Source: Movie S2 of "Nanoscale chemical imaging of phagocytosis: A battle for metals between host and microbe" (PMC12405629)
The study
The authors ask how human neutrophils handle zinc when they meet and take up a model microbe, the budding yeast Saccharomyces cerevisiae. They combine X-ray fluorescence element maps of frozen cells with live fluorescence microscopy and yeast viability tests.

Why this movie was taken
It adds a live view to the frozen-cell maps. It is the full time-lapse behind the stills in Figure 5A. Serum-coated (opsonized) yeast were labelled with FluoZin-3-AM, a fluorescent probe for free zinc; the neutrophils, from healthy blood donors, were left unstained. Three panels show the same field: left, transmitted light; middle, the FluoZin-3 signal in false colour, from purple (low) to yellow (high), on black; right, the two overlaid. The panel identities are read from the frames and the text, as the panels are not labelled. The printed clock runs from 0 to 180 min; the frame interval is not stated for this movie and no scale bar is visible.

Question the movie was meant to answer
What happens over time to the free-zinc signal of yeast cells in the presence of neutrophils?

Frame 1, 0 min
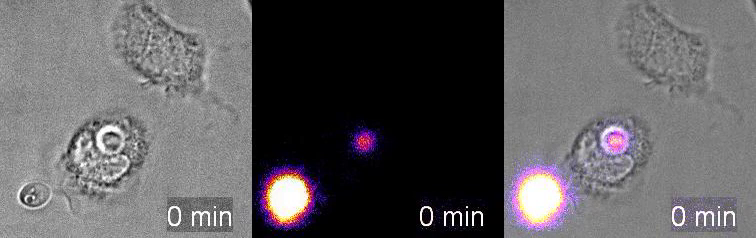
Two human neutrophils share the field with two serum-coated yeast, and the experiment asks what happens to the yeast's free zinc when the phagocytes deal with them. In general, neutrophils recognise opsonins through complement and Fc receptors, push actin-driven membrane around the particle and seal it in a phagosome. Granules and the NADPH oxidase then attack the microbe there, and metal supply can be part of that attack: zinc can be withheld by calprotectin or, in some phagocytes, raised to toxic levels. Only the yeast carry FluoZin-3, so the signal starts as a report of their own labile zinc.

At 0 min, the lower neutrophil already appears to hold one round, thick-rimmed yeast, so the clock does not start at first contact. The pale curved areas beside this yeast may be nuclear lobes or vacuoles. A second yeast lies free just outside this neutrophil, while the upper neutrophil, spread with thin trailing processes, has no visible cargo.

The free yeast saturates the display, whereas the apparently engulfed one is dim. Zinc may already have fallen inside the phagosome, but unequal probe loading, probe leakage, acid quenching or focus could also explain one pair's difference. Saturation may also hide early changes in the free yeast.

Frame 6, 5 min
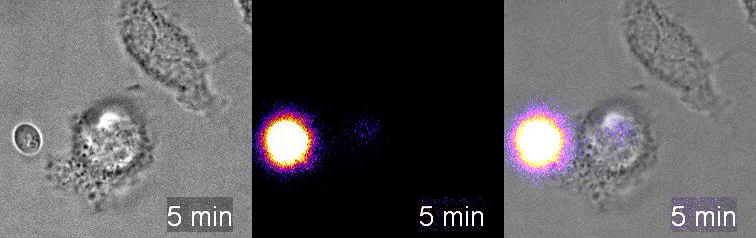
The engulfed yeast loses most of its remaining FluoZin-3 signal within five minutes, leaving a faint, diffuse glow inside the lower neutrophil. Lower free zinc is one reading. However, the neutrophil has rounded up and the yeast's crisp rim has given way to a bright, blurred patch, so the yeast may also have left focus. Probe leaking from a damaged yeast, or oxidants from the phagosome destroying it, would dim it too. The free yeast still saturates the display, which argues against a field-wide loss of signal but cannot exclude modest bleaching.

The same neutrophil now pushes a granular protrusion into the area beside where the free yeast lay, probably by actin assembly. That yeast has shifted along the neutrophil's flank, with a visible gap between them. Yeast cannot crawl, so it was probably nudged or carried by fluid, and is not yet captured. The upper neutrophil elongates and shifts, still without visible cargo, as a motile cell would.

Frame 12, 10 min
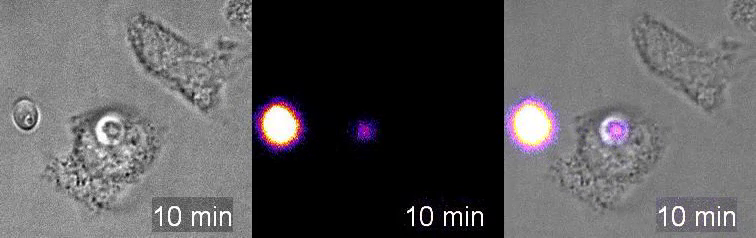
The engulfed yeast still holds FluoZin-3 and some free zinc: its signal returns to about half its starting level, as a compact spot inside a crisp, bright-rimmed body, just as the lower neutrophil flattens and spreads again. Rim and signal sharpening together point to focus, so the near-loss at 5 min was probably largely the yeast leaving the focal plane as its host rounded up, rather than zinc loss or probe destruction. A real rebound in zinc is possible but not needed, and incomplete refocusing could explain why the recovery is partial. The signal stays within the yeast, with no visible spread into the neutrophil, though small leakage could go undetected.

The free yeast remains saturated. Its smaller glow fits sharper focus too, so it is not evidence of falling zinc. The lower neutrophil keeps its granular protrusion extended on that side, but the yeast sits slightly farther along its flank, still across a gap and uncaptured. The upper neutrophil broadens into a wedge, probably by reorganising its actin cortex, and still shows no cargo.

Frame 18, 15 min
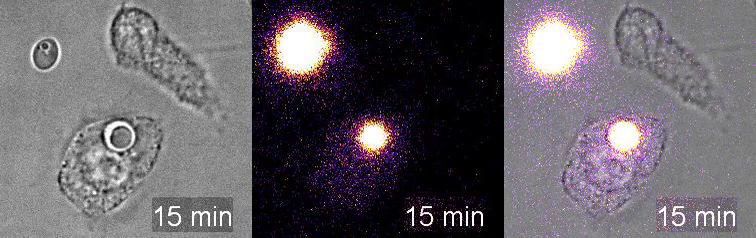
The neutrophil holding the yeast now shows a faint, diffuse fluorescence through its cytoplasm, which weakens the earlier view that signal stayed within the yeast. FluoZin-3 may have leaked from the yeast and be reporting zinc in the host, but neutrophil autofluorescence could contribute. The unfed upper neutrophil lacks a comparable glow, so a link to cargo is plausible. When this began is unclear: background noise rises across the whole field, so display scaling or exposure probably changed. The engulfed yeast's jump to saturation therefore cannot be read as a zinc surge, though it clearly retains probe and labile zinc; its sharper rim suggests that focus helped too.

The same neutrophil has withdrawn its granular protrusion and become a smooth oval, without taking the free yeast, which has drifted farther away, probably by fluid motion. The upper neutrophil has polarised, with a broad end nearer that yeast and a tapering tail, as in directed migration, but they are not touching.

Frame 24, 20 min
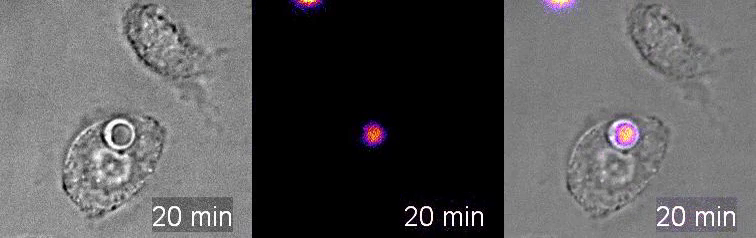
The neutrophil keeps its engulfed yeast in the same place, and the yeast still holds FluoZin-3 and labile zinc. Its signal drops from saturation to a compact spot within the display range, but its rim is as crisp as before, so focus is an unlikely cause. Background noise and the host's diffuse glow vanish too, which supports a display or exposure change at 15 min. The spot is about a third brighter than at 0 min and two to three times brighter than at 10, so if those displays are comparable the yeast shows no net loss after 20 minutes; better focus may account for the gain. The lost host glow does not show that leaked probe was cleared.

The free yeast has largely left the field, leaving only the edge of its glow, probably carried by fluid. It escapes capture for now and can no longer serve as a useful comparison. The upper neutrophil has shortened into an oval, leaving frayed processes at its former tail, as when myosin contracts the rear and adhesions release. It still shows no cargo, and its earlier polarity did not lead to visible capture.

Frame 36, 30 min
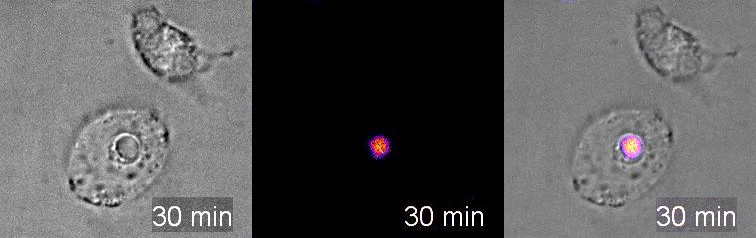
The neutrophil now appears to carry its yeast phagosome deeper into the cell: the yeast stays near the host's margin until 25 min, then lies closer to the centre by 30 min. Neutrophil phagosomes are known to move toward the cell centre (PMC10952784), and in macrophages dynein pulls large ones inward (PMC5719076); here, host reshaping could also have displaced it.

The pale structure below the yeast becomes a distinct non-fluorescent ring at 25 min, slightly smaller than the yeast, then is no longer separate. A vacuole or nuclear lobe passing through focus is likely, though a poorly labelled second yeast is possible. By 30 min a small granular lobe hugs one side of the yeast, whose own edge and interior remain smooth. The host is changing too: its cytoplasm becomes less granular from 20 to 30 min and dark granules gather at its margin, perhaps an early sign of spreading, degranulation or damage.

FluoZin-3 stays compact and dips only slightly at 25 min before recovering, so this interval gives no evidence of progressive zinc loss. The thinner rim suggests that focus has changed. The free yeast is essentially gone, while the upper neutrophil extends, then contracts into a compact, lobed shape, still without visible cargo.

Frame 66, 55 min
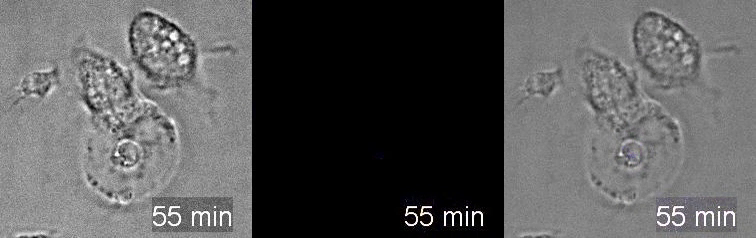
The host neutrophil clears first, and only then does the engulfed yeast lose its FluoZin-3 signal. By 35 min the host is a rounded disc with smooth cytoplasm and dark granules mostly at its margin, yet the yeast is as bright as at 30. The signal then falls to roughly a third by 40 min, a tenth by 45 and a trace by 50. The rim stays visible, so simple defocus is unlikely, and the abrupt onset fits steady bleaching poorly.

The yeast changes at the same step. Its edge beside the granular lobe is continuous at 35 min but interrupted by 40, and dark material then spans the gap and persists. This suggests a breached or collapsing yeast, though a small focal shift could contribute. A breach could release zinc or probe, or admit oxidants and chelators such as calprotectin, a neutrophil cytosolic protein (PMC2763347). No glow appears in the host, but one as faint as at 15 min would be hidden. Strong spreading, degranulation or early death could explain the nearly immobile host; rounding also precedes rupture in NETosis (PMC6138659).

A labelled glow returns briefly where the free yeast left the field, clearest at 35 min and gone by 50, too partial to be a control. By 55 min another neutrophil touches or overlaps the host's upper edge, and a smaller cell or fragment lies nearby. Neutrophils can recruit one another with leukotriene B4, but chance migration is possible. The upper neutrophil rounds up with bright vacuole-like bodies, without labelled cargo.

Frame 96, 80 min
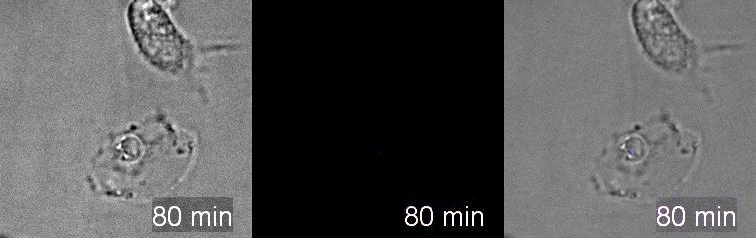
The host neutrophil now behaves like a dying or dead cell, which favours early death over the strong spreading I offered at 55 min. A neighbour seems to deform it first. The visiting neutrophil leaves the upper edge, and by 60 min a rounded cell with a dark, granular tail sits at the lower margin, possibly the same one. A strand already runs from that tail to the host's granule-lined side, which has straightened from an arc into a line beside it. The strand persists at 65 min and is gone by 70.

By 70 min the upper margin has caved in toward the yeast, and it changes little afterwards. The yeast hardly moves, so the cell is probably collapsing around it rather than crawling. Pulling may have torn or released that edge, although the timing alone cannot prove it. By 75 min the thin, clear edge away from the yeast lies slightly farther out than before, so the host is slack and displaced rather than shrinking evenly.

The yeast keeps most of its rim but only a trace of FluoZin-3. If the host is failing, reversible acid quenching becomes less likely, but zinc loss and probe loss remain inseparable. The upper neutrophil still elongates and moves, trailing fine fibres, so conditions have not disabled every cell.

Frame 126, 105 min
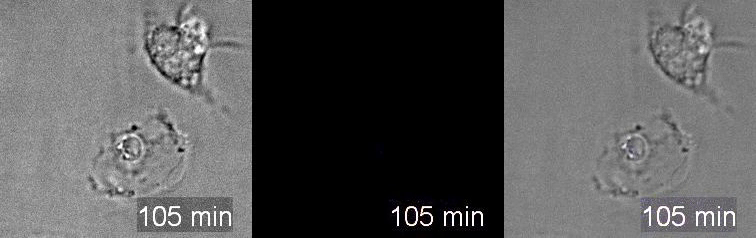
The host neutrophil continues to fail slowly, with no sign of recovery. Its granular upper margin barely moves, but between 85 and 90 min its thin, clear edge on the side away from the yeast buckles into a fold, which outlines a clear, lens-shaped loop by 95 and has drawn slightly inward by 105. Loss of adhesion or a slackening membrane probably lets this edge peel back. No neighbour is touching it, so this step needs no outside pull.

The yeast keeps its position and its barely detectable FluoZin-3 trace. Its rim persists around most of its circumference but is open on the side with the granular material, so the wall region is durable while that side looks damaged. The lack of any rebound further weakens transient quenching, but cannot distinguish low zinc from lost or destroyed probe.

The upper neutrophil remains active: it spreads a broad, granular sheet at 95 min, withdraws it by 100, then compacts around bright, vacuole-like bodies. Probably actin protrusion and myosin contraction alternate while its thin processes stay anchored. It carries no labelled cargo and does not contact the failing host.

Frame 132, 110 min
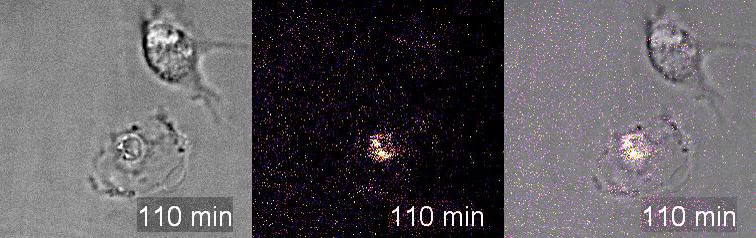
The yeast has not emptied completely: it still holds some FluoZin-3 bound to zinc, or at least some residual fluorescence. Its apparent jump from a bare trace is not evidence of a zinc surge, because noise rises across the whole field, as at 15 min, pointing to a display or exposure change. The rim looks much the same, so focus explains little. My "trace" was therefore a low signal below the display range rather than proof of near-complete loss.

What remains is uneven, with patches along one side and the lower part of the yeast, near the granular material at its rim. Probe or zinc may persist in a vacuole or in damaged contents pressed to one side, but noise limits this reading. The failing host is only slightly above its surroundings, and the upper neutrophil, without visible cargo, is slightly raised too, so autofluorescence could suffice; there is no obvious diffuse glow like that at 15 min.

The host's clear, lens-shaped marginal loop barely changes, as expected of slack membrane in an inert cell. The upper neutrophil contracts into a smoother oval while a forked process stays anchored behind it, so it remains motile.

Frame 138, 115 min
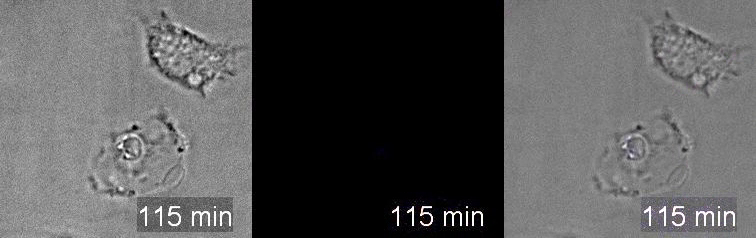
The yeast's residual FluoZin-3 signal probably has not changed: it falls from bright patches to a bare trace just as the field-wide noise vanishes, while the rim and granular material stay the same. That supports a display or exposure change at 110 min, as at 15 min, and shows no sudden zinc release. The yeast still sits at the low level reached by 50 min, and low zinc and lost probe remain inseparable.

The failing host hardly moves. Its clear marginal loop keeps almost the same lens shape, so a stable fold of slack membrane fits better than a growing bleb.

The upper neutrophil, by contrast, goes from a compact oval to a broad, flattened, granular sheet with short spikes, and its forked process is no longer separate. It has probably spread by actin assembly along its anchored processes. One bright, round, vacuole-like body lies near its lower edge, but carries no visible FluoZin-3, so it is not evidence of a captured labelled yeast.

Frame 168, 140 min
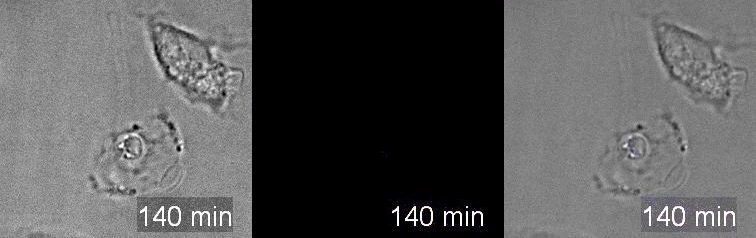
The failing host has probably reached an inert end state: over 25 minutes its granular margin and marginal fold barely change, with none of the shape cycling expected of a living, motile neutrophil. The yeast also stays in place, its partial rim and adjoining granular material unchanged, and FluoZin-3 flickers only at the bottom of the display. The steep loss before 50 min is therefore neither reversing nor visibly progressing, though a further decline could be hidden at this level.

The upper neutrophil still remodels quickly. By 120 min it ruffles beside a thin membrane flap, by 125 it contracts into a ball leaving thin processes behind, and by 130 it pushes granular cytoplasm out on that same side. It then spreads broadly, with a thin, clear edge by 140, probably through myosin contraction followed by renewed actin assembly. A large, bright-capped vacuole-like body stands out at 135 but not at 140; ruffling could have trapped fluid in a macropinosome, but focus could also explain it. Without visible FluoZin-3, it is not evidence of labelled yeast, and the neutrophil does not touch the failing host.

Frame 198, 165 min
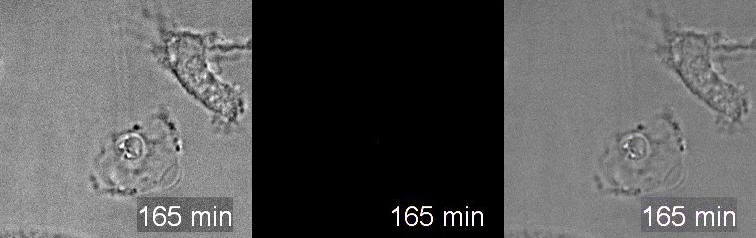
The engulfed yeast and its failing host remain inert for another 25 minutes, which strengthens the end-state reading. The yeast's rim, the granular material beside it and the host's marginal fold barely change. FluoZin-3 flickers between a very faint trace and nothing visible, with no steady trend, so this interval shows no clear further decline. At the display floor a small change cannot be told from noise, and low zinc remains inseparable from lost probe or bleaching.

The upper neutrophil still cycles quickly. By 145 min it contracts into a ball, leaving thin remnants behind, and by 150 it has shifted away from the host. It spreads back by 155 with a ruffled, granular end. At 160 it looks like two bodies joined at a waist, perhaps a myosin-driven constriction, though a second overlapping cell is possible. By 165 it is one elongated cell with a thick side strand, probably an anchored process or a neighbour's extension. It neither touches the host nor shows labelled cargo, so no visible clearance of the failing cell has begun.

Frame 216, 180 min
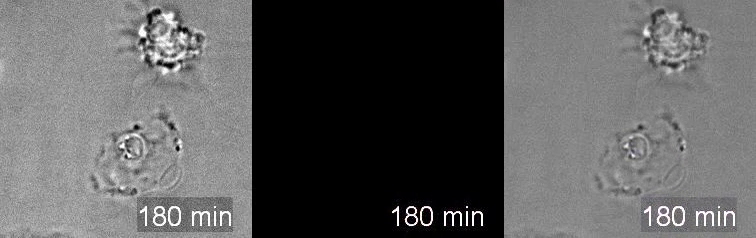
The yeast ends the movie with its free-zinc report off: FluoZin-3 shows at most a flicker at the display floor, while its rim and the failing host's granular margin and fold stay unchanged. The one lasting change in signal is therefore the steep loss between 35 and 50 min, which never reverses. That fits zinc depletion in the phagosome, but it began as the yeast's edge became interrupted and after the host had cleared, so zinc or probe escaping from a damaged yeast fits as well. One yeast, without a lasting free-yeast comparison, cannot exclude lost, destroyed or bleached probe.

The upper neutrophil stays active. It is a smooth spindle at 170 min, with bright vacuole-like bodies toward one end. By 175 that end is a small granular body on a very thin neck. By 180 only a compact, ruffled, spiky ball remains. Myosin may have pinched and then retracted a tail, but the closed outlines strengthen the second-cell possibility raised at 160 min; that cell could simply have left. The side strand shortens to a forked stub by 175, favouring the neutrophil's own process. No clearance of the host begins.

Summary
Neutrophils engulf opsonized microbes into phagosomes, where granule contents, oxidants and altered metal supply can attack them. Here the lower neutrophil apparently already holds a yeast at 0 min, so capture is not seen. A free yeast stays saturated with FluoZin-3 to 15 min, moves along this cell's flank uncaptured, and is leaving the field by 20 min. The engulfed yeast's signal fluctuates early, partly through focus (5–10 min) and a probable display or exposure change (15 min), but shows no net loss up to 35 min. Meanwhile the host's cytoplasm smooths from 20 min, and by 35 it is a rounded, clear disc with marginal granules. Only then does the signal fall, to roughly a third by 40 min and a trace by 50, as the yeast's edge becomes interrupted on one side. Residual signal reappears at 110 min amid raised background noise. The host is deformed beside a strand from a neighbour at 60–65 min, partly collapses by 70, and stays almost inert to 180, probably dying or dead. The upper neutrophil keeps spreading and contracting without visible labelled cargo, so conditions did not disable every cell.

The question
The movie answers this partly. The engulfed yeast's FluoZin-3 signal is as high at 35 min as at the start, falls to a trace by 50 min, and does not recover by 180. Its visible rim argues against simple defocus, and the abrupt, late onset against steady bleaching alone. The saturated signal at 15 min is not a reliable zinc rise, and the residual signal at 110 min shows that emptying was incomplete then. The pattern fits declining free zinc, but leaked, quenched, oxidized or bleached probe could also explain it, and leakage deserves weight because the yeast looks damaged at the same time. A glow as faint as the host's at 15 min would be hidden at the usual display. Only one yeast is followed throughout, and the free one leaves too early to be a control, so the movie cannot show that the neutrophil caused the loss.

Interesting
First, host clearing precedes the yeast's signal loss. The cytoplasm is clear by 35 min, while FluoZin-3 drops between 35 and 40. Host failure may have exposed the yeast to released enzymes, oxidants or cytosolic calprotectin, a zinc-binding protein also found in NETs (PMC2763347); lytic death or NET formation could be involved, since cells round up before rupture in NETosis (PMC6138659). I am fairly confident in the order, but not the cause. Membrane-impermeant DNA dye, a chromatin marker and oxidase or PAD4 inhibitors could establish mechanism.

Second, a granular lobe lies against the yeast by 30 min, before the loss, and the yeast's edge facing it is interrupted by 40 and remains so to 180 min, while most of the rim persists. It could be a breach that spilled zinc and probe, or collapsed contents inside a durable wall. Confidence is moderate for the change and low for its identity. Labelled granule proteins, a zinc-independent yeast dye, a yeast viability dye and correlative electron microscopy would help.

Third, a neighbour touches or overlaps the host at 55 min, and a strand runs from a nearby cell to its straightened edge at 60 and 65, before the collapse at 70. It may have torn a weakened margin, though chance is plausible; confidence is low to moderate that it pulled. Membrane-labelled neutrophils, contact statistics and leukotriene B4 receptor blockade could test this.

